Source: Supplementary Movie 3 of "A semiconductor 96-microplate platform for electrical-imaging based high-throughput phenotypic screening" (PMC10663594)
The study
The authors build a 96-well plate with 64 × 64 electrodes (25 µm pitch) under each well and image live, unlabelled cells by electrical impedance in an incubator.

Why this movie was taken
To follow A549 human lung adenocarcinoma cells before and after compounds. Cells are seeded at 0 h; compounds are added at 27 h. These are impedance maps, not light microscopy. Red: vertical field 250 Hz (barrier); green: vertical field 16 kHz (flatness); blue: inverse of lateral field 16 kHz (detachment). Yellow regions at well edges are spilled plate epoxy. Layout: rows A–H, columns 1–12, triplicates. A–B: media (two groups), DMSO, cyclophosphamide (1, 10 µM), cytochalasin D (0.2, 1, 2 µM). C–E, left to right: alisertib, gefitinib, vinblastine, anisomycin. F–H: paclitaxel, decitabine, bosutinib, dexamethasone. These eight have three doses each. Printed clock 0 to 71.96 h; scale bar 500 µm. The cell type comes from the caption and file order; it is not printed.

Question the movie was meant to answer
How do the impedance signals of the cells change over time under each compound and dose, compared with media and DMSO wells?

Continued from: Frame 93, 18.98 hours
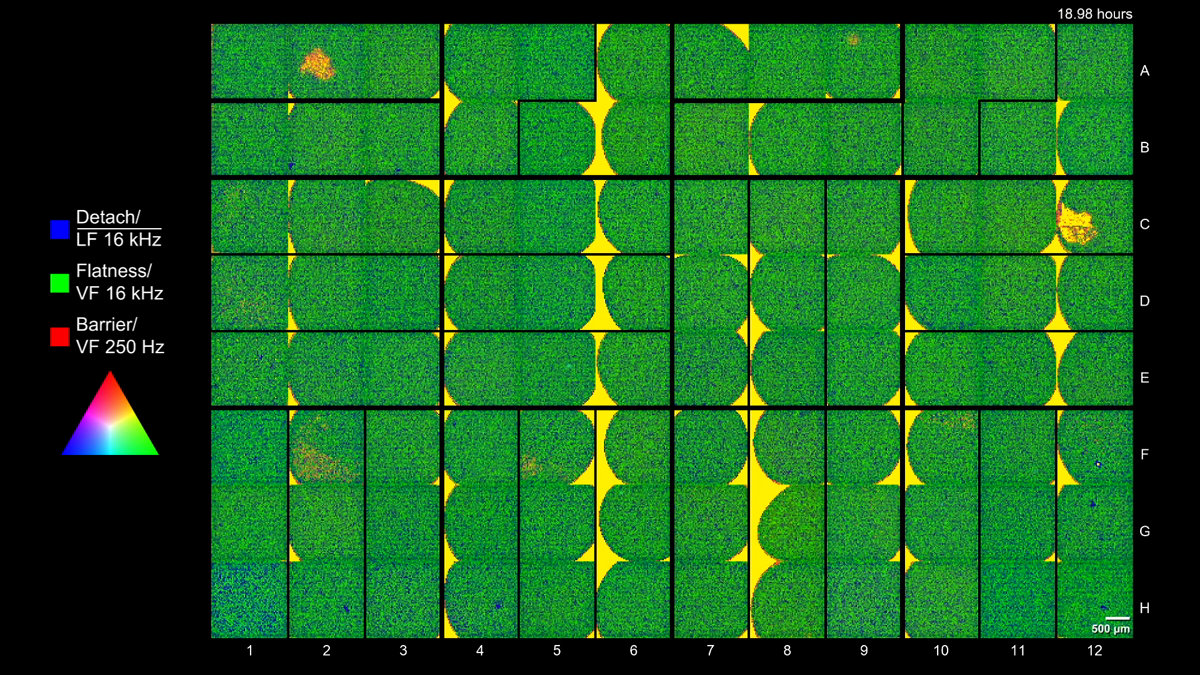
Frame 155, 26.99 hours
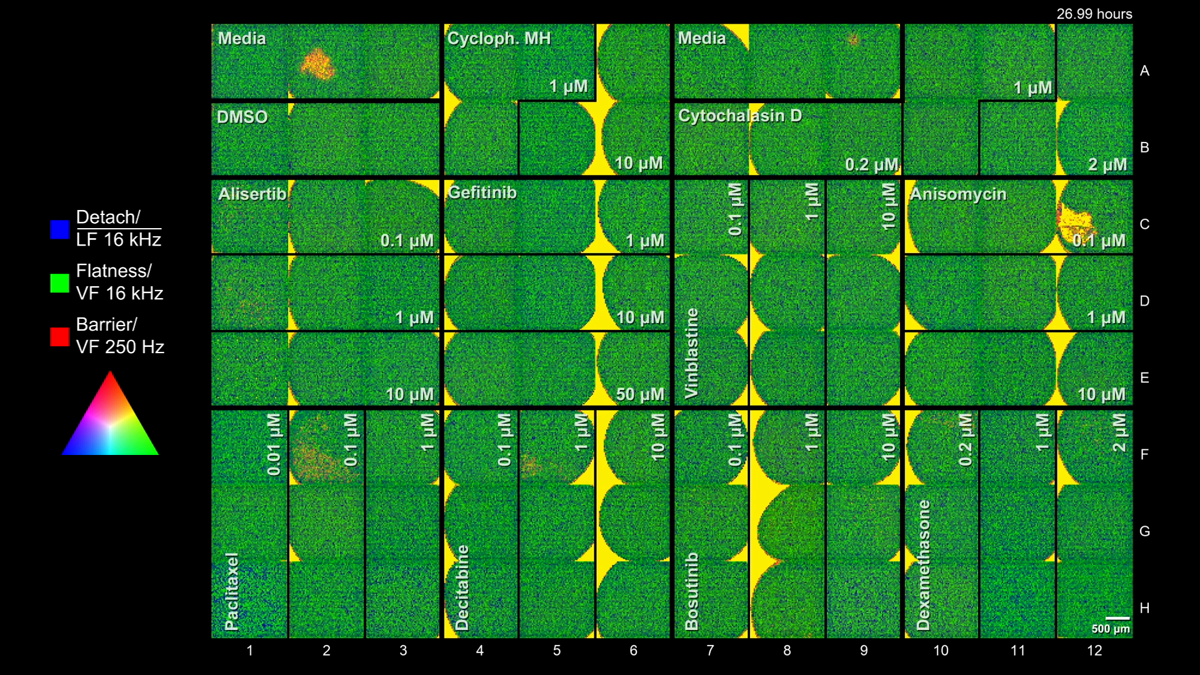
A549 cells enter the drug test as a largely settled, near-continuous layer. Over these eight hours average flatness holds level while bright and dark electrodes even out and isolated detached electrodes decline a little further, with no abrupt phase. Crawling, remodelling of adhesions and some division probably fill the remaining gaps, so net coverage changes little even though individual cells may still be moving.

Barrier stays low, so the layer covers the electrodes without strongly sealing them, unlike MDCK cells on the same platform, whose barrier signal is near maximal by this stage. The faint tints, in wells such as C8, B7, C11, G8 and F8, largely repeat differences already present at 0.97 h, before cells registered, so they say little about junctions. Loss of flatness or coverage should therefore be easier to read after treatment than loss of barrier.

The dark spots in H4, F12 and G12 have disappeared, again favouring dissolving bubbles. Some baselines remain unequal: H1 (0.01 µM paclitaxel) and H9 (10 µM bosutinib) keep more detached electrodes, while F2 and C12 retain local patches. These differences precede treatment. The clock is held at 26.99 h while the compound names appear, so none of this reports a drug response.

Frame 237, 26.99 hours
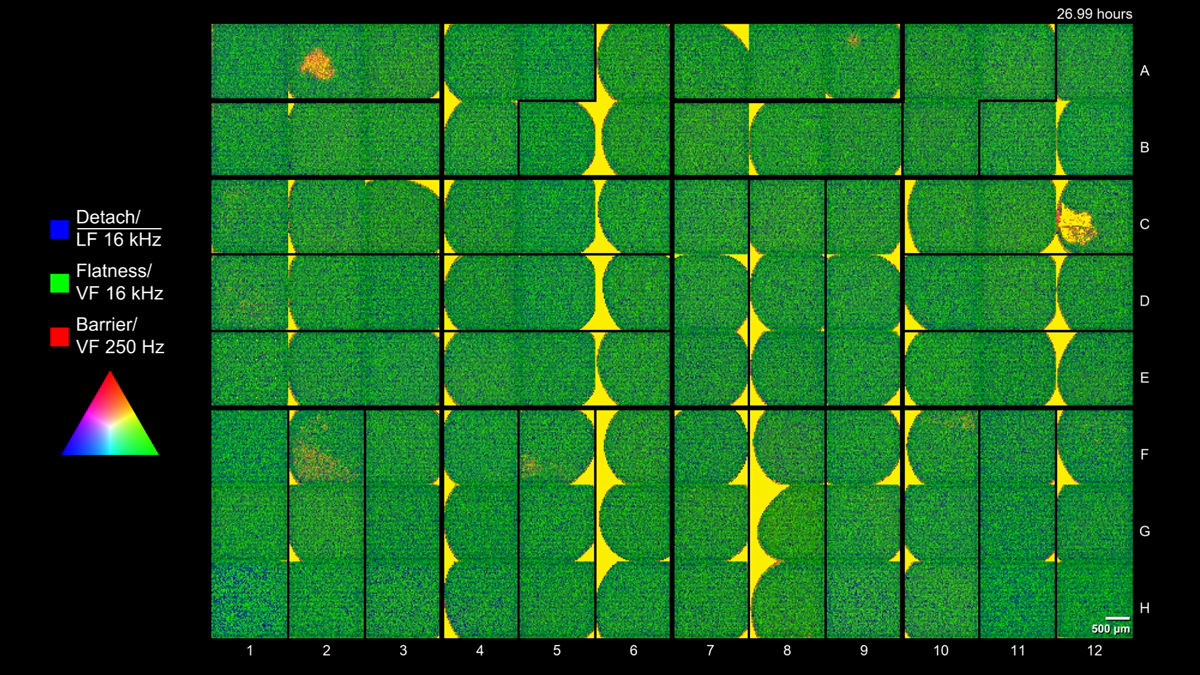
The A549 layer does not change here: the clock stays at 26.99 h while the compound names are removed, so this is the same pre-drug state and no time has passed for cells to respond.

With the names gone, the starting point is easier to see. Local barrier patches persist in F2 (0.1 µM paclitaxel), F5 (1 µM decitabine), F10 (0.2 µM dexamethasone) and C12 (0.1 µM anisomycin), and also in the untreated media well A2, so none of them reports drug action. The 1 µM bosutinib wells also start with a barrier tint above most of the plate, similar in F8 and G8 and weaker in H8. Later changes in these wells should be judged against their own baselines. Elsewhere, flatness is fairly even, so a loss of cell spreading or coverage should stand out once the compounds act.

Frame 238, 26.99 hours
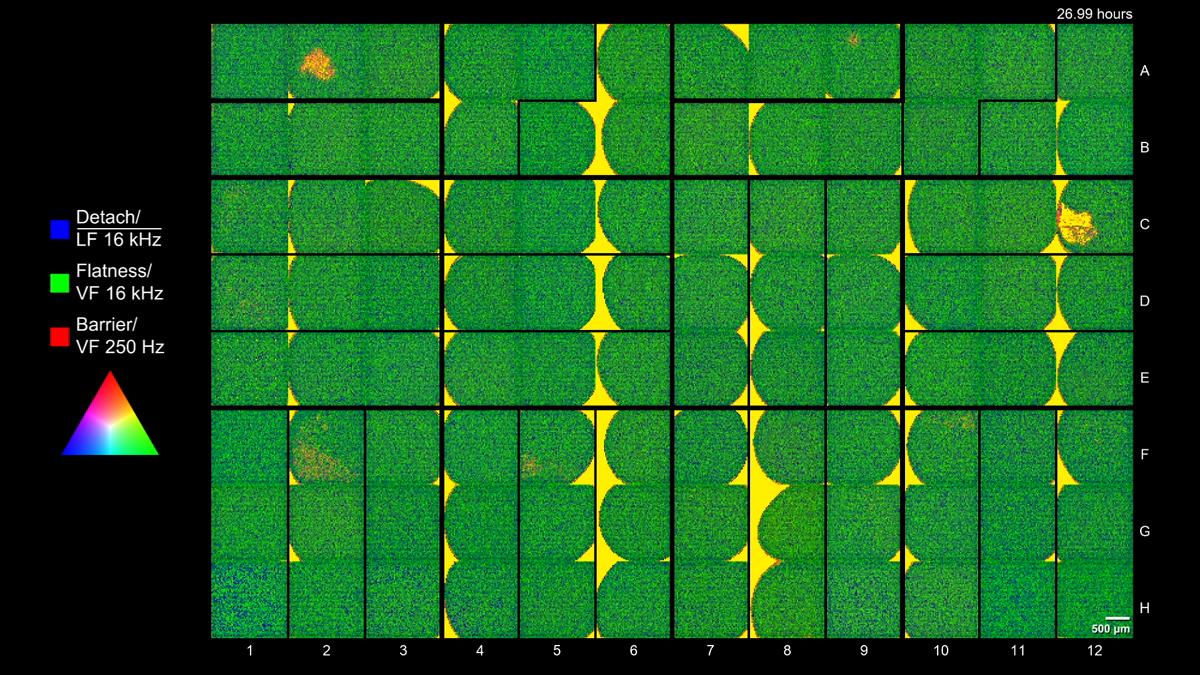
The A549 layer shows no change here, because the clock is still held at 26.99 h. Flatness, detached electrodes and local barrier patches match the previous frame well for well, including the stronger barrier tint in G8 and the more detached H1. This is the same pre-drug state displayed again, so it says nothing about how stable the cells are and contains no compound response.

One addition to the baseline is that A9 also carries a small barrier patch near its upper edge, which, like those in F2, F5, F10 and C12, must not be read later as a drug effect.

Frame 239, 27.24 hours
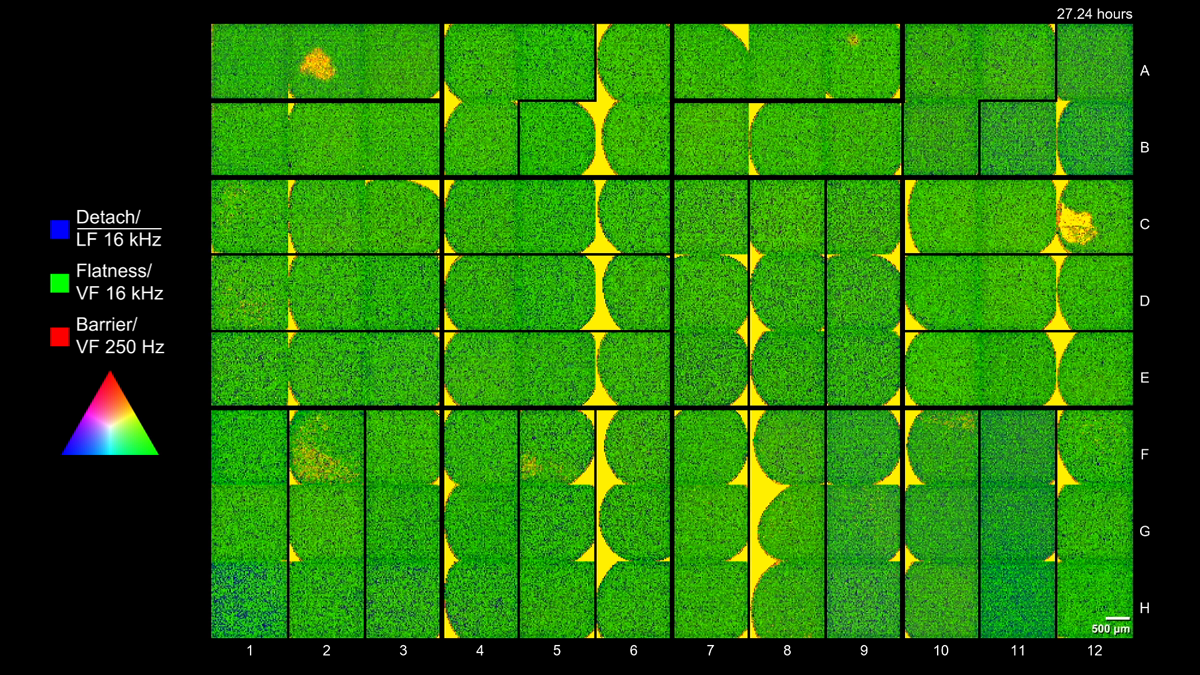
Nearly every A549 well, including media and DMSO, gains flatness and barrier together within about 15 minutes of treatment, while the detachment signal collapses. A change this fast and this shared most likely reflects liquid addition, cooling or altered medium rather than sudden spreading, so drug effects must be read as differences from it.

The cytochalasin D wells are among those that hold back. The wells that appear to hold 2 µM (A12, B11, B12) gain only about a third as much flatness as DMSO and lose only about half as much detachment, and the presumed 1 µM group (A10, A11, B10) lies in between. They have not fallen below their own starting level. This graded pattern fits the drug's fast mechanism: it caps actin barbed ends, so cortex and lamellipodia may already be losing support, without any need for new gene expression.

The 10 µM bosutinib wells (F9, G9, H9) lag as much, perhaps because Src-family inhibition disturbs focal adhesions, though H9 began sparse. F11, G11 and H11 lag too; dexamethasone's mainly transcriptional action is usually slower and the other doses do not match, so a local handling difference is likelier there. It makes the bosutinib effect provisional. The other compounds show no clear separation yet.

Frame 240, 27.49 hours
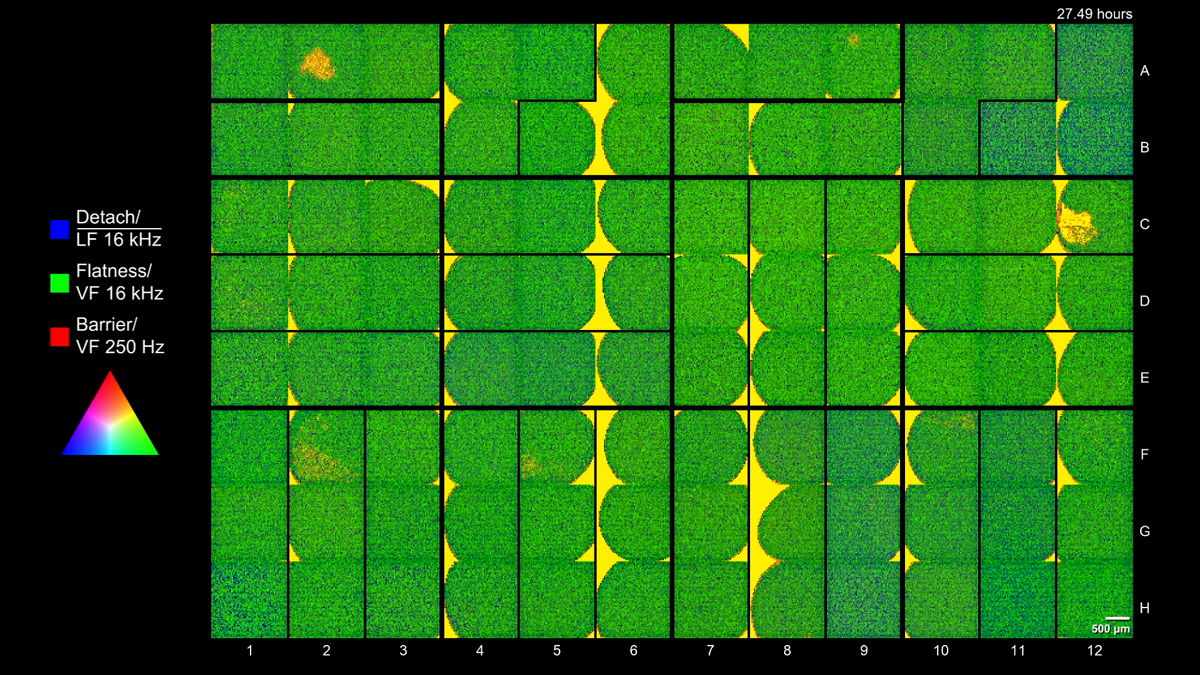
Cells in the strongest cytochalasin D wells now lose contact outright: as the shared step at compound addition begins to fade, A12, B11 and B12 fall below their own pre-drug flatness and detached electrodes appear, while the presumed 1 µM group stays above its start. This fits collapse of actin-supported margins within half an hour.

Two kinase inhibitors now separate more clearly. The 10 µM bosutinib wells have already given back the whole step and slightly passed their starting detachment, while control wells still keep much of the gain, strengthening last note's provisional effect. In the gefitinib block, E4–E6, probably the top dose, lose flatness together, about twice as much as rows C and D. Both responses fit rapid weakening of adhesion or protrusion, through Src-family signalling for bosutinib and EGFR for gefitinib, perhaps with off-target inhibition at high dose.

Vinblastine wells (C7–E9) go the other way, gaining flatness while all others lose it, at all three doses. Microtubule loss can release GEF-H1 and activate RhoA in other cells, reinforcing adhesions; but the weak dose dependence leaves a dispensing effect possible.

F11, G11 and H11 only fade with the rest, still favouring a baseline shift over a dexamethasone response.

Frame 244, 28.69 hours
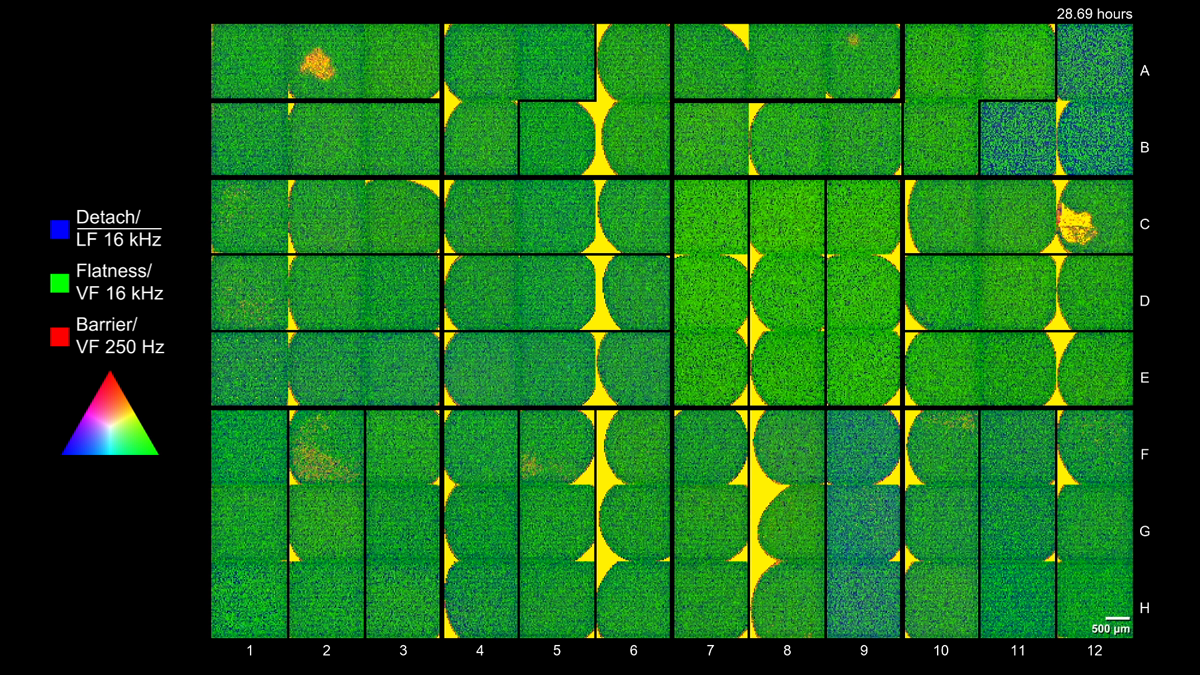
The A549 responses are now separating from the handling effect. Media and DMSO wells give back most of the step gained at compound addition, supporting liquid addition or cooling as its cause.

Vinblastine wells (C7–E9) instead keep gaining flatness at all three doses, and hold more barrier than controls. This growing divergence makes a dispensing effect less likely and fits microtubule loss reinforcing contractility and adhesion, perhaps through GEF-H1 and RhoA. The weak dose dependence may mean even the lowest dose is saturating. Crisper detached electrodes between the bright ones could be small gaps opened by contraction.

The presumed 2 µM cytochalasin D wells become a coarse mosaic, with roughly a quarter of electrodes strongly detached, as expected if cells collapse around remaining adhesions. The presumed 1 µM cells not only recover but pass the controls in flatness, so mild barbed-end capping may relax the cortex and let cells lie flatter. Bosutinib at 10 µM deepens toward detachment in all three wells, strengthening a real effect.

Top-dose alisertib (E1–E3) also drops below its starting level within about an hour, alongside gefitinib's top row, while their lower doses do not. That is too fast for mitotic arrest and points to off-target kinase inhibition or a high-dose effect of the vehicle. Anisomycin at 1 and 10 µM keeps slightly more flatness than controls.

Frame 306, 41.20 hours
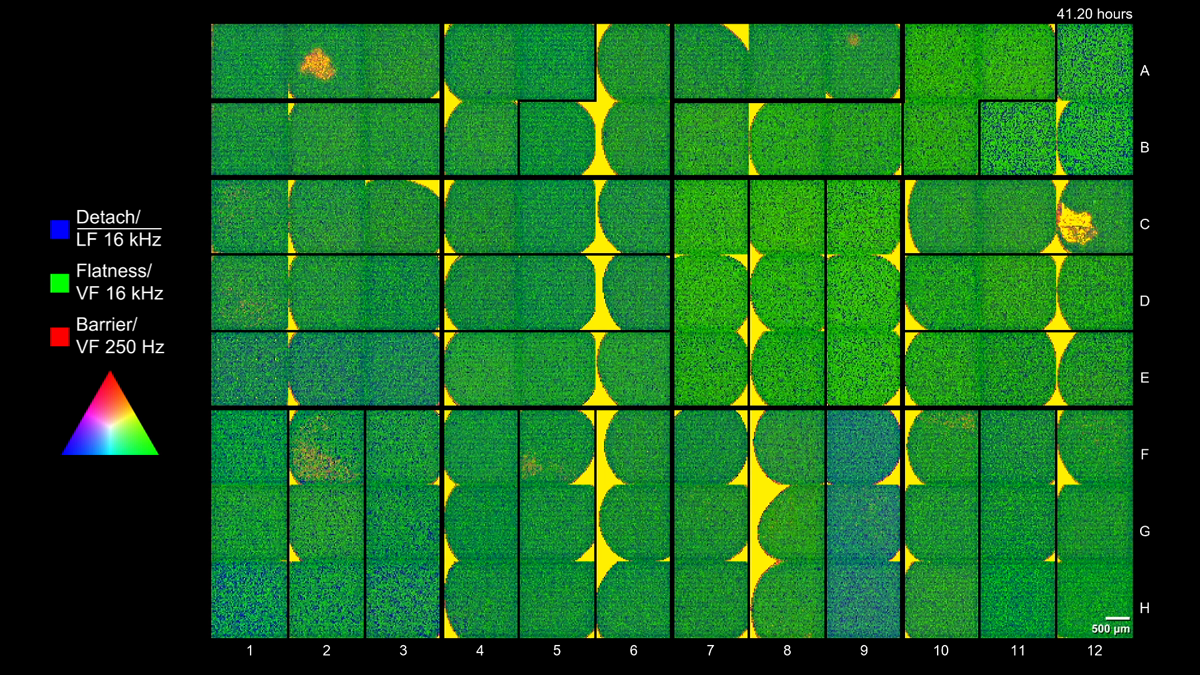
Paclitaxel now opens gaps in the A549 layer, over hours rather than minutes. Detached electrodes multiply from about 33 h, first in H1 and H3, then H2, with only small rises in rows F and G. H1 holds the lowest dose but began sparse, so local density seems to matter more than dose at this stage; it goes from 2% to about 27% strongly detached, so its response is not just a sparse start. A slow rise is expected if unsynchronised cells reach mitosis one by one, stall and round up; these maps cannot show spindles or exclude cell death. Top-dose alisertib deepens more diffusely, but from a shift that began within an hour, so mitotic arrest can explain only the later part.

Vinblastine's flatness gain passes its peak near 30 h but persists. Paclitaxel's lack of it suggests microtubule loss matters, yet in other cells taxanes also release GEF-H1 and activate RhoA (PMC13751295, PMC13559774), so that pathway alone may not explain the difference.

The presumed 2 µM cytochalasin D wells regain their pre-drug average, especially after about 35 h, but stay a coarse mosaic; drug depletion or compensatory actin production could explain this. The presumed 1 µM wells and 1 and 10 µM anisomycin remain flatter than controls. Bosutinib at 10 µM stays detached. Top-dose gefitinib returns to control level by about 33 h, while controls change little.

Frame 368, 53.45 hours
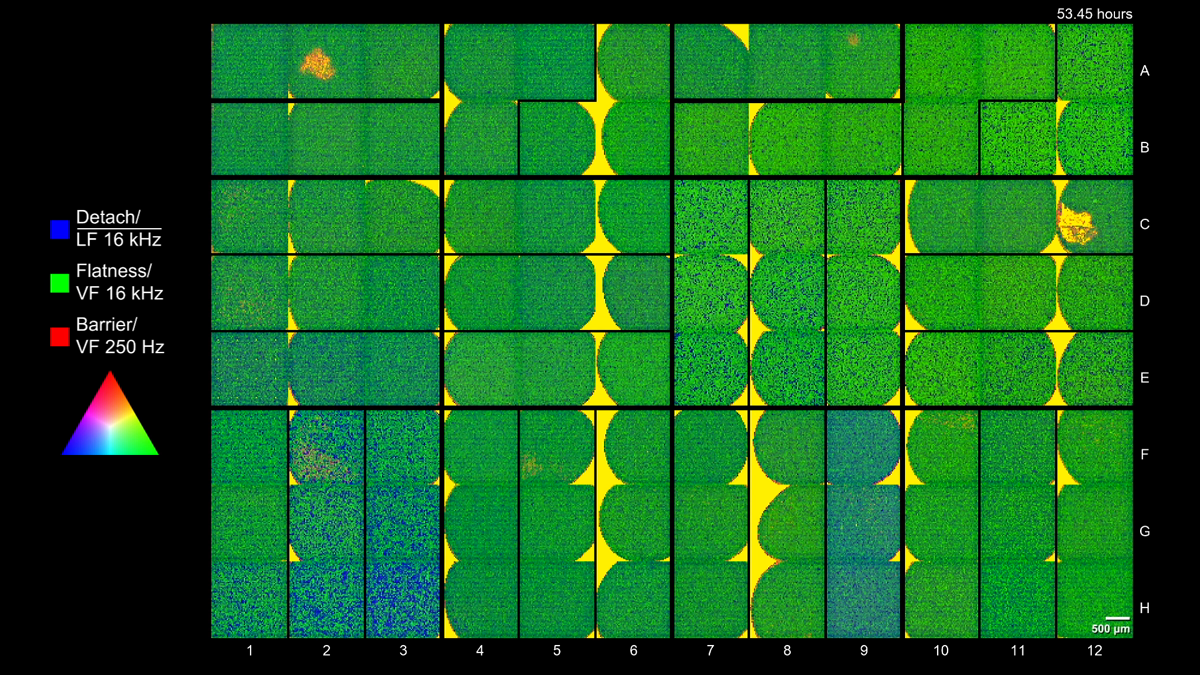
The antimitotic drugs are now eroding the A549 layer itself. In the paclitaxel wells, detached patches coarsen and merge, most in H3, where about three quarters of electrodes become strongly detached, then H2, with G3, F2 and G2 following by 47–49 h. At 0.01 µM the response is brief: H1 peaks near 47 h at almost 40% and is already closing, F1 peaks at about 6%, and G1 hardly opens. Cells arrested in mitosis probably accumulate, and in other work A549 cells held by paclitaxel mostly slip out of mitosis, with some dying afterwards (PMC9520339); either could shape this thinning.

Vinblastine cells lose their early flatness advantage. E7, E8 and D8 open gaps from about 49 h, then C7 and D7, while column 9 changes less. If the columns carry rising doses, this runs against dose, so my earlier idea that all doses are simply saturating is too simple.

The dexamethasone wells do the opposite: all nine, at every dose, grow flatter than decitabine and low-dose bosutinib wells in the same rows. This slow, dose-independent gain fits saturated glucocorticoid receptor signalling, which arrests growth of A549 cells in other work (PMC6207728).

The presumed 2 µM cytochalasin D cells regain contact and pass the media average, supporting a largely reversible effect. Bosutinib at 10 µM stays detached and top-dose alisertib eases from a peak near 45 h. Media and DMSO wells show no comparable gap opening.

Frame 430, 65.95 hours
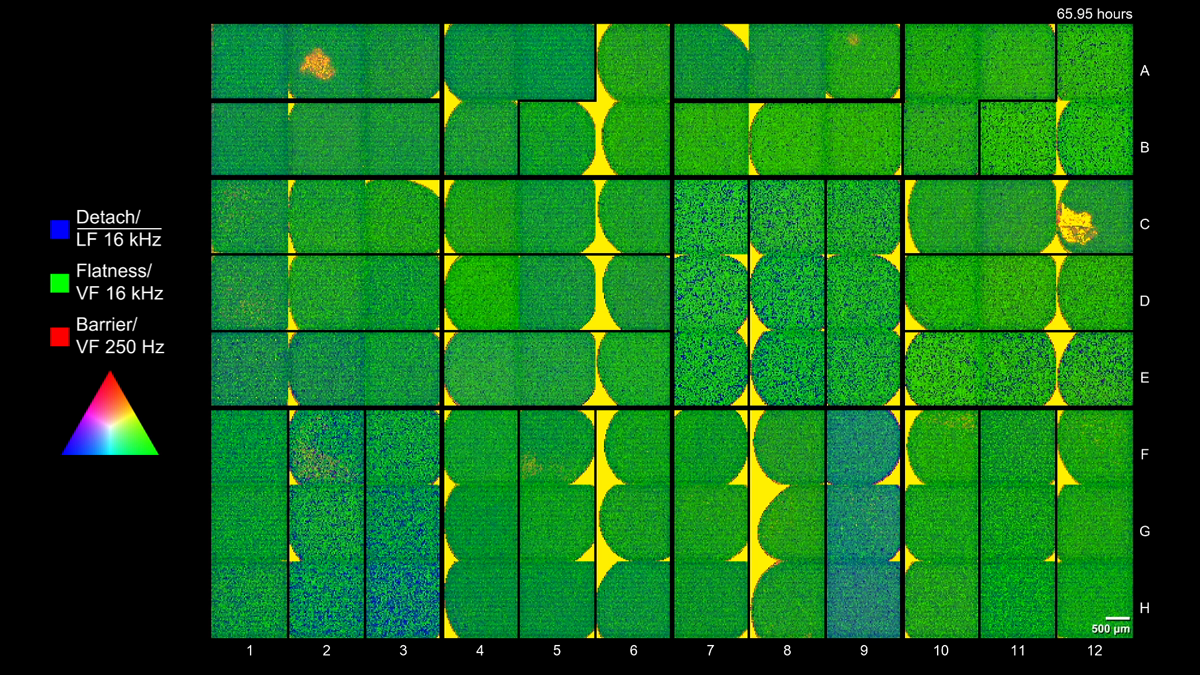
The two microtubule drugs now take A549 cells in opposite directions. Paclitaxel-treated cells regain contact: gaps peak near 54–55 h at 0.1 µM and near 56–58 h in G3 and H3 at 1 µM, then shrink, while H1, which peaked much earlier, is almost closed. A longer response at higher dose suits a drug that holds cells longer before they escape. A549 cells arrested by paclitaxel or a vinca drug usually slip out of mitosis in other work (PMC9520339), so survivors are probably respreading, perhaps as large multinucleated cells.

Vinblastine-treated cells keep losing coverage in most wells. Column 9 now joins in, but its strongly detached electrodes stay at 1–3%, against 4–9% in columns 7 and 8, so it is both later and milder. Cells without microtubules may respread more slowly, though E7 has already passed its peak.

Cells in E10–E12, apparently anisomycin's top-dose row, break into small dark gaps that have been building since the mid-40s and are clear by about 60 h, while the cells between them stay flatter than controls. Prolonged translation block probably depletes short-lived survival or adhesion proteins in some cells, with ribotoxic stress possibly contributing.

All dexamethasone wells continue to flatten. Top-dose alisertib, especially E3, edges back toward flatness. Bosutinib at 10 µM stays detached. D4's rise lacks replicate support, so well drift is likelier than gefitinib action.

